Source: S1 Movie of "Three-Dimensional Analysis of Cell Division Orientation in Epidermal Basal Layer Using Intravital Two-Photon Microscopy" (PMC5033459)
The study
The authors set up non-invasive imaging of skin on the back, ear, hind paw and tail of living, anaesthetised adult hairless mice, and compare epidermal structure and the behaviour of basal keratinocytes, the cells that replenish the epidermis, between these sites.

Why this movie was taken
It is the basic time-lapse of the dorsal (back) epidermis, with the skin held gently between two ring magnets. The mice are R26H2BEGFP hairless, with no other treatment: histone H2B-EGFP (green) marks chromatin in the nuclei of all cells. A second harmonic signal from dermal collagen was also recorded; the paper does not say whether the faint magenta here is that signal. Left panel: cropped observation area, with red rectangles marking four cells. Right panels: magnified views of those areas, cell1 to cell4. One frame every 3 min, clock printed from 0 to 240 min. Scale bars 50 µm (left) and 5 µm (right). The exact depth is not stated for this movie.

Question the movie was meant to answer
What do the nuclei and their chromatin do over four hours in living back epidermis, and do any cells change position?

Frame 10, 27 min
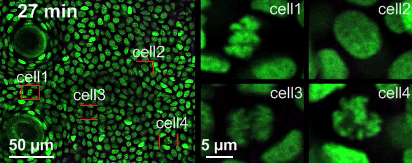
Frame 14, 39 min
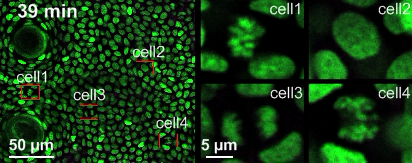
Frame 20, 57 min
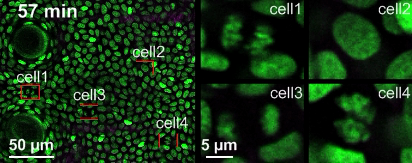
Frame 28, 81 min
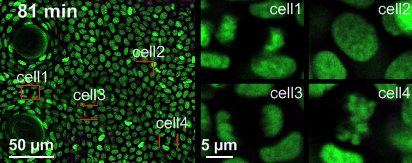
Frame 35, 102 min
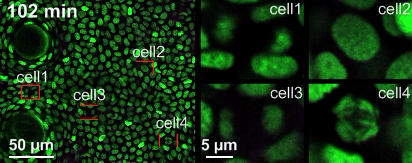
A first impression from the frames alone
Anaphase and nuclear recovery are slow as well as prometaphase, which suggests a general slowdown. Seen in the notes' measurements: cell4's sets go from about 5 to 6-6.5 µm in 12 min and near 8 µm by 132 min; cell2's from 5 to 6 µm in 15 min; cell1's drift from about 9 to 11 µm between 81 and 102 min. Only cell1's first 3 min step is faster, near 0.5 µm/min. Established: warm cultured mammalian cells commonly separate chromosomes at around 1 µm/min, and the spindle checkpoint delays anaphase onset rather than slowing later movement. Inference: because later steps are slow too, checkpoint arrest alone is not enough; cool skin, anaesthesia or mechanical confinement are better single explanations. A brief fast phase could fall between frames.

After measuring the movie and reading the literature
Chromosomes separate briskly, then creep, in living skin
In all four dividing cells of this living mouse back skin the two chromosome sets part fairly quickly for about 3 to 6 minutes and then creep apart for half an hour or more, but the movie cannot show whether that creep is abnormal or what causes it.

What is missing comes first. Nobody recorded skin temperature, no warm or unanaesthetised control exists among the movies, and frames are three minutes apart. The proposed general slowdown therefore cannot be tested here, and neither can its cause.

What is seen: when a cell divides, its two chromosome sets are pulled apart and then settle into two nuclei. I measured the distance between chromosome halves along each cell's own division axis. In 4 of 4 back skin cells separation starts with a burst, 0.46-0.70 µm/min over six minutes, then falls to 0.07-0.12 µm/min from 6 to 27 minutes. The three cells followed long enough reach their widest distance about 40-75 minutes after onset, then draw back by about 1-1.6 µm. A threshold change and a second rendering of cell4 agree. One hind paw cell shows the same two-phase form, with a somewhat faster creep near 0.14 µm/min.

The first reader's late speeds are right. The claim that only cell1 begins faster is wrong: all four do. 'Slow nuclear recovery' is not established, since areas grow and level off but there is no reference.

Does this imply a general slowdown? It may. By the authors' staging cell4 spends about 75 minutes between prometaphase onset and separation, and a checkpoint delay would not by itself stretch the later creep. But the burst is not clearly abnormal, and the creep may be ordinary telophase drift and cell reshaping. Embryonic mouse skin explants show short anaphases, though judged differently.

Cooling is my leading but untested candidate. Only body temperature was supported, under a water-immersion lens; the skin is drawn as a fold pulled off the body and clamped to a dish; another group found an unheated window cooling tissue to 32-33 °C. Isoflurane is equally untested. Magnet pressure is not needed for the two-phase form, since the hind paw cell lacked magnets, but its faster creep leaves a contribution open. Progressive decline is also not excluded: the two cells dividing later gained 4.65 and 4.55 µm in 27 minutes, against 5.15 and 6.72 for the two earlier ones. Four cells are too few to decide.

The paper shows and stages this time course (Fig 4A, S4 Fig) without measuring speed. What is left as new is modest: a measured two-phase curve in four cells of one animal's movie, and a caution against reading mitotic timing from this set-up as physiological without a temperature record.

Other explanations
1. Ordinary biphasic anaphase plus telophase drift in small packed cells. For: burst then creep in 4 of 4 back cells and 1 hind paw cell; later draw-back in 3 of 3. Against: mouse embryonic skin explants show anaphase of about two 5-min frames, but judged by membrane, not distance. 40%.
2. Magnet pressure or ischaemia. For: the authors saw nuclei distort and some metaphases stop in ischaemic epidermis, data not shown; the one hind paw cell, held without magnets, creeps slightly faster (about 0.14 against 0.07-0.12). Against: 4 of 4 back cells separated, and the hind paw cell has the same two-phase form. One cell from another site is a weak control. 10% as sole cause.
3. Isoflurane: used throughout, no contrast available, not excluded. 10%.
4. Progressive light damage or decline. For: the two later cells gain less in 27 min (4.65 and 4.55 µm) than the two earlier ones (5.15 and 6.72), and the lowest burst is the last cell's; panel brightness falls from 62 to 45. Against: late creep rates have no clear order (0.10, 0.12, 0.07, 0.09). With n = 4 not excluded. 5-10% as main cause.
5. Checkpoint delay alone explains the long metaphase, not the creep. 5%.
6. Measurement artefact. Against: threshold test, S2 rendering, and dorsal divisions 3.9 ± 3.5° from flat. For: some frames go out of focus. Under 5%.

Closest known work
Nearest: PMC5033459 (source, opened), Fig 4A: the same cell4, staged by eye. Left as new: measured separation for 4 cells, and the burst-then-creep form.
PMC6959978 (opened): E16.5 mouse back skin explants, H2B-GFP, 5-min frames, anaphase 'short, typically two 5 min frames'. Same tissue, but embryonic, explanted, a different criterion, and imaging temperature not in the passages read.
PMC6592681 (opened): embryonic skin explants at 37 °C, 10-min intervals, division angles; no speed in passages read.
PMC6718468 (opened): an unheated window cools tissue to 32-33 °C; blood flow and leukocytes, not mitosis.
PMC6706241 (opened): in fly cells slower separation delays mitotic exit, so slow nuclear recovery would need no separate cause.
PMC12935310 (opened): human RPE1 anaphase; no usable speed in passages read.
Ten searches found no temperature or anaesthesia test of mitosis in adult skin.

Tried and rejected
Free two-cluster distances gave a false 3-5 µm for undivided plates and hid the burst; replaced by fixed-axis halves. Exponential fits (time constants 19.6, 21.6, 24.9 min for cells 1, 3, 4; 8.5 for truncated cell2; 12.5 for hind paw) used unequal windows and were not compared. My first draft said cells dividing early and late behave alike; the 27-min gains fall in the two later cells, so that is withdrawn. It also called the hind paw cell alike; its creep is somewhat faster. Nuclear area as proof of slow recovery was rejected for lack of a reference. A single scaling factor could not be tested.

